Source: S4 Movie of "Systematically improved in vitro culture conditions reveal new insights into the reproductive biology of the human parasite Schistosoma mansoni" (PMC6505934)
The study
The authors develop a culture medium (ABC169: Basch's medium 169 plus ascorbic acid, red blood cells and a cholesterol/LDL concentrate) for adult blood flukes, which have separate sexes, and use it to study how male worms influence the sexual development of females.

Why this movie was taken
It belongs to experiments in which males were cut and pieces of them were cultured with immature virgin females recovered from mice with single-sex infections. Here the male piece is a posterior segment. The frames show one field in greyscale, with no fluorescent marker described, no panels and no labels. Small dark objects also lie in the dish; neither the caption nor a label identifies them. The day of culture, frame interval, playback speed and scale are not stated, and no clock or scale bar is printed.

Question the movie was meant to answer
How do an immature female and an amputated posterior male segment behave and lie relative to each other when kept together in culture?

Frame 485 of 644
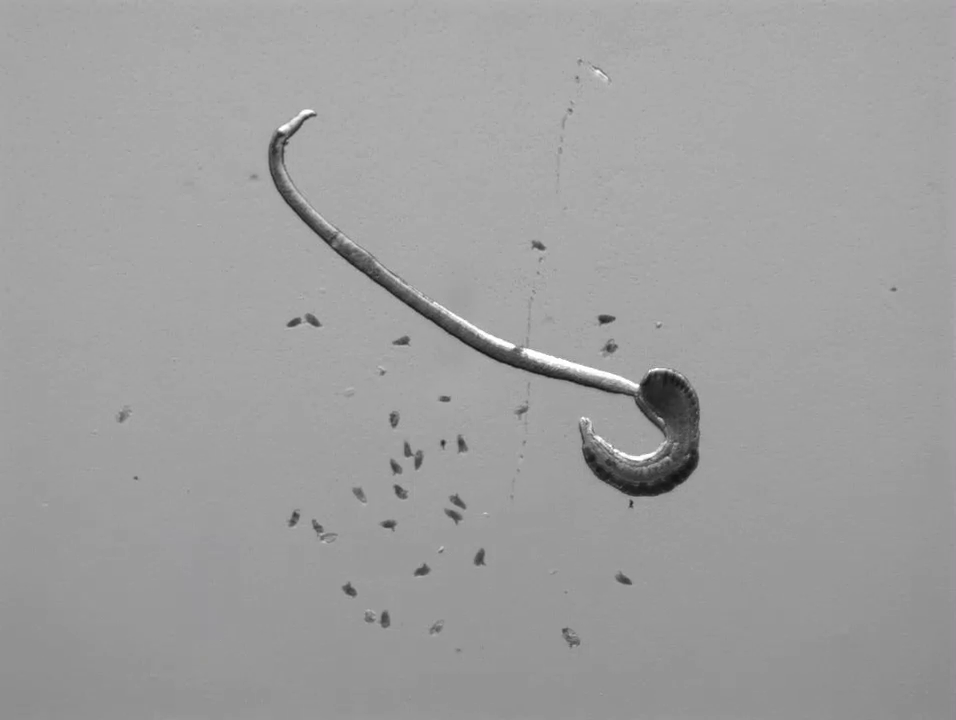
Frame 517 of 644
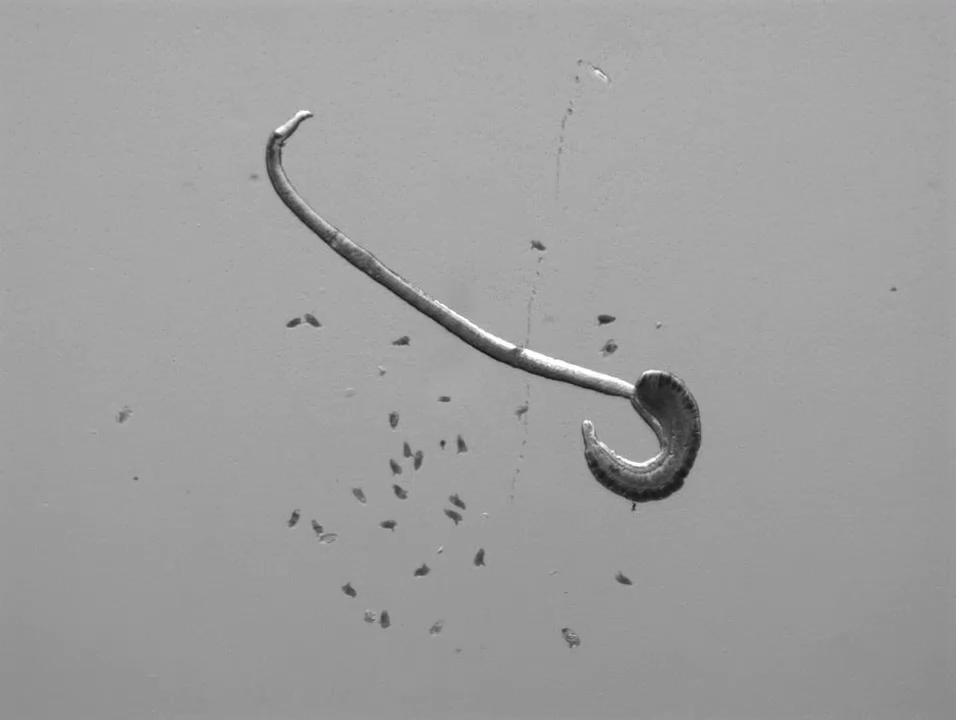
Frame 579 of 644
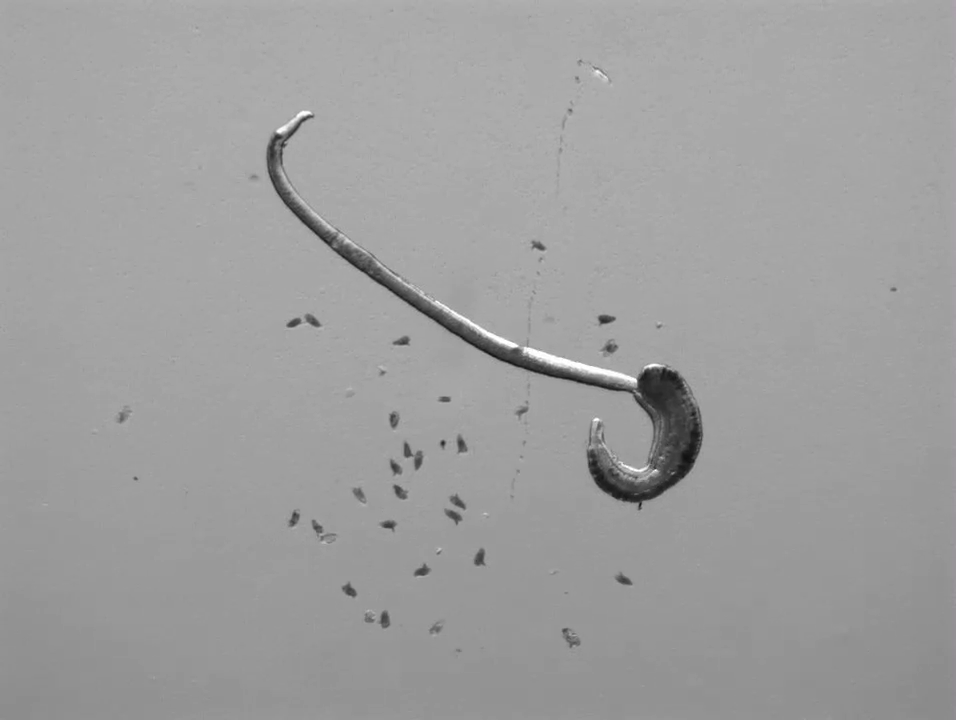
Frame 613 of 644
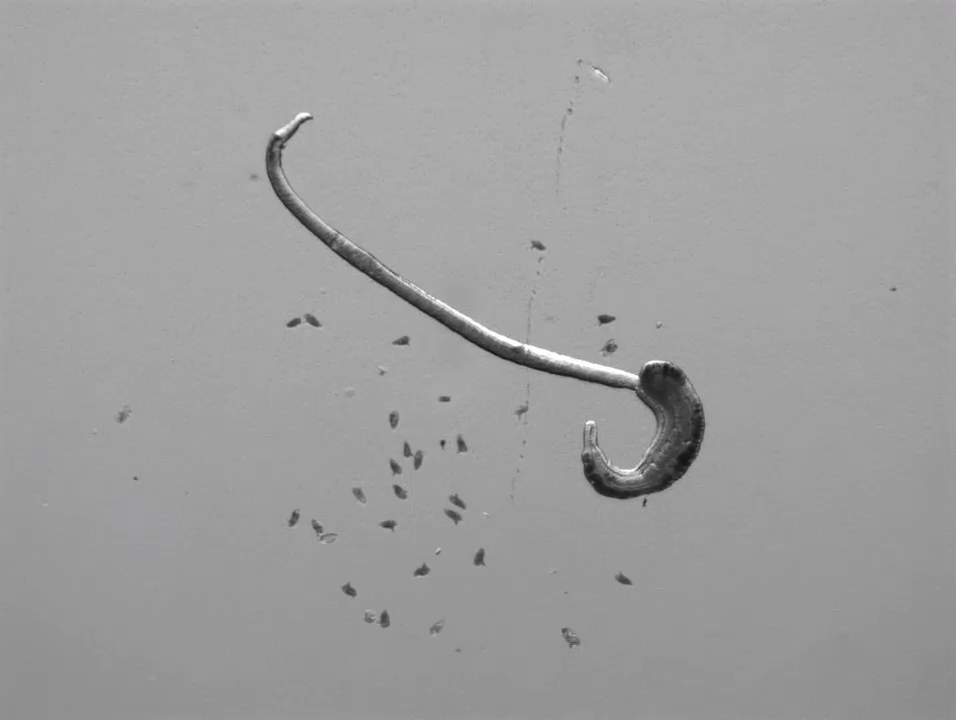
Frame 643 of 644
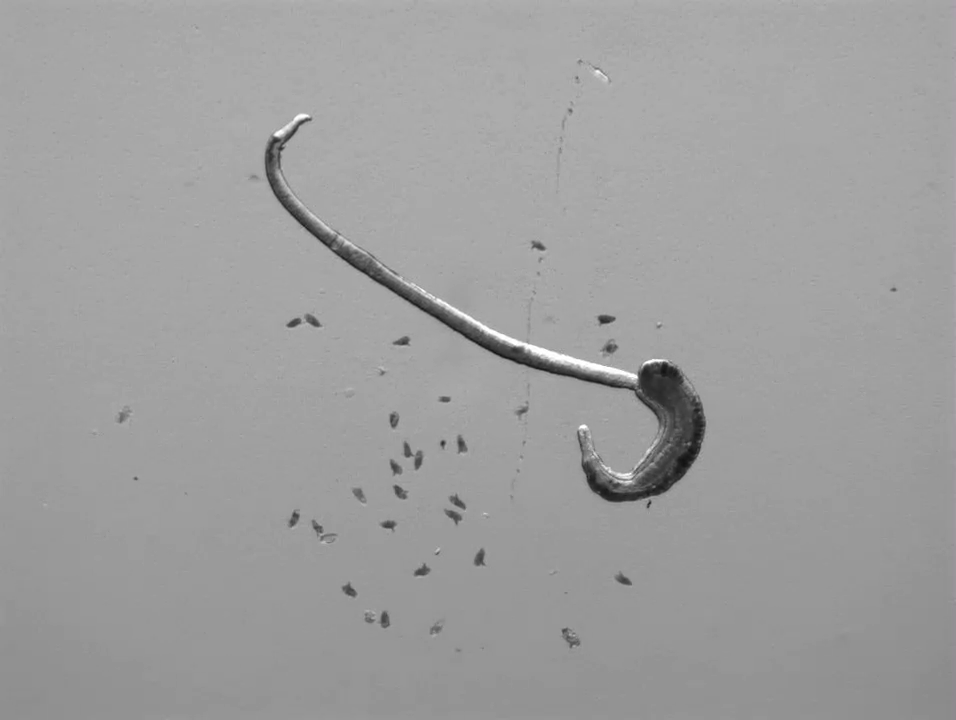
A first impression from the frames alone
The pale finger at the tail could be the female's hind tip leaving the far end of the canal. Frames: a pale, slender finger stands out from the darker tail, with a step at its base for much of the late movie. It becomes longer and clearer while fine parallel lines appear along the inner side, running from the blunt end toward the tail. Two readings remain. It may be the male's own tail, stretched by circular muscle, with the lines being canal lips. Or the female may run the whole length of the canal and emerge behind. The second would change the answer to the movie's question: the segment would be clasping her along its full length, not just holding her at the cut end. The finger lengthens while the segment lengthens and her exposed body neither stretches nor slides in, which favours the male tail unless her hidden part extends by itself.

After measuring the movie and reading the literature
Pale tail finger is probably the male's own
In the one worm pair filmed, the pale finger at the end of the cut male piece is there from the start and lengthens late while the female's exposed body stays still, so it is more likely the male's own tail tip than the female poking out, although no marker proves it.

A male blood fluke holds the thinner female in a groove along his belly. Here a cut rear piece of a male holds an immature female whose front part lies free. The question is whether a pale finger at the far end of the piece is her hind tip or the male's own tail. No label marks either worm and only one pair was filmed, so the answer is an inference.

The finger is real but not a late event. A step in width at its base is found in 319 of 322 frames, from the first, and the fine inner lines are also visible early. Late in the movie it lengthens by 12-13%, whether its base is defined by brightness or by width. The field is stable to 0.35 px.

Three observations favour the male's tail. While the finger gains 4-4.5 px, the exposed female stays within 1 px in 55 of 64 frames, and a test shift of 4 px would have been recovered. Over the same frames the male wall beside the finger also stretches, from 9.5 to 12.2 px. And only one tip is seen. In Fig 4B of the paper, where a stained female does emerge from such a piece, her stub and a separate male tail are both visible. A headless male in Fig 4E ends in a thin pale hook, and the finger's notch and groove fit folded tail lips, though a pore could look alike.

Other measurements go against this reading or fail to help. The base looks like a sleeve at frames 551-613. The finger does not narrow as it lengthens. Finger length and wall stretch do not vary together over the whole movie (-0.56); part of that comes from frames 301-423, where the brightness edge moves 5 px and the width edge only 2 px. A female extending only her hidden part would give nearly the same record. I put the male's tail at about 77% and the female's tip at 14%.

Full-length clasping is already visible in another pair in Fig 4B, and Fig 4A appears to show this pair with the same tip. S5 Fig, from a related experiment, is a chromosome plot. The two other movies opened show no adult worms. What remains is a live view of one tail tip changing length, whose cause was not tested. This is of low interest; staining or sectioning such a pair would decide it.

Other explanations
A. Female hind tip leaving the canal, about 14%. For: sleeve-like base at 551-613, constant finger width, and Fig 4B (1 pair shown) proves a female can cross nearly a whole posterior segment and emerge. Against: no second tip that could be the male's tail, exposed female still during the lengthening, outline smoothing by 643. Her hidden part could extend alone, which no test here excludes. 
B. Male tail with the female's end lying in its groove, about 7%. For: internal line and notch. Against: no second body is resolved. 
C. Apparent lengthening from rotation, focus or shading, about 2% as the whole account of the late gain, because two edge definitions agree (12-13%); likely a contributor to the 301-423 dip. 
The inner lines fit canal lips, with or without her beneath; this is inferred. Whether she fills the canal in this pair cannot be told.

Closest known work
PMC6505934 (source, opened): nearest. Fig 4B shows the claimed geometry in a stained pair; two ends there, one here. What is left as new: only a live record of one tail tip lengthening, without proof of whose it is. 
Popiel and Basch 1984 (not opened; known through PMC6505934): male segments pair with females and cause local vitelline development. 
PMC4055629 (opened, passages): follows movement of the posterior tip of paired and single worms, so a mobile tail is ordinary; no finger length. 
PMC6743411 and PMC10252128 (opened, passages): female held in the male's ventral groove; no tail morphology in the passages read. 
PMC7846515 and PMC3206467 (opened, passages): canal and tegument in general; no tail tip description found.

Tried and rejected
Width as a test of stretch against sliding: the expected fall of 1-2 px is near the mask error, and none was seen. Wall-mark tracing in a check collapsed to the edge; in a check only the nearest mark stayed on track, the others jumped or merged. Patch tracking of the female jumped. Correlation of tip-to-mark with finger length (0.83-0.95) is not counted as evidence because both share the tip as origin. Finger length against the adjacent wall gap gives -0.56 overall and 0.18 late, so frame-by-frame covariation is not claimed; only the late net increase of both is.

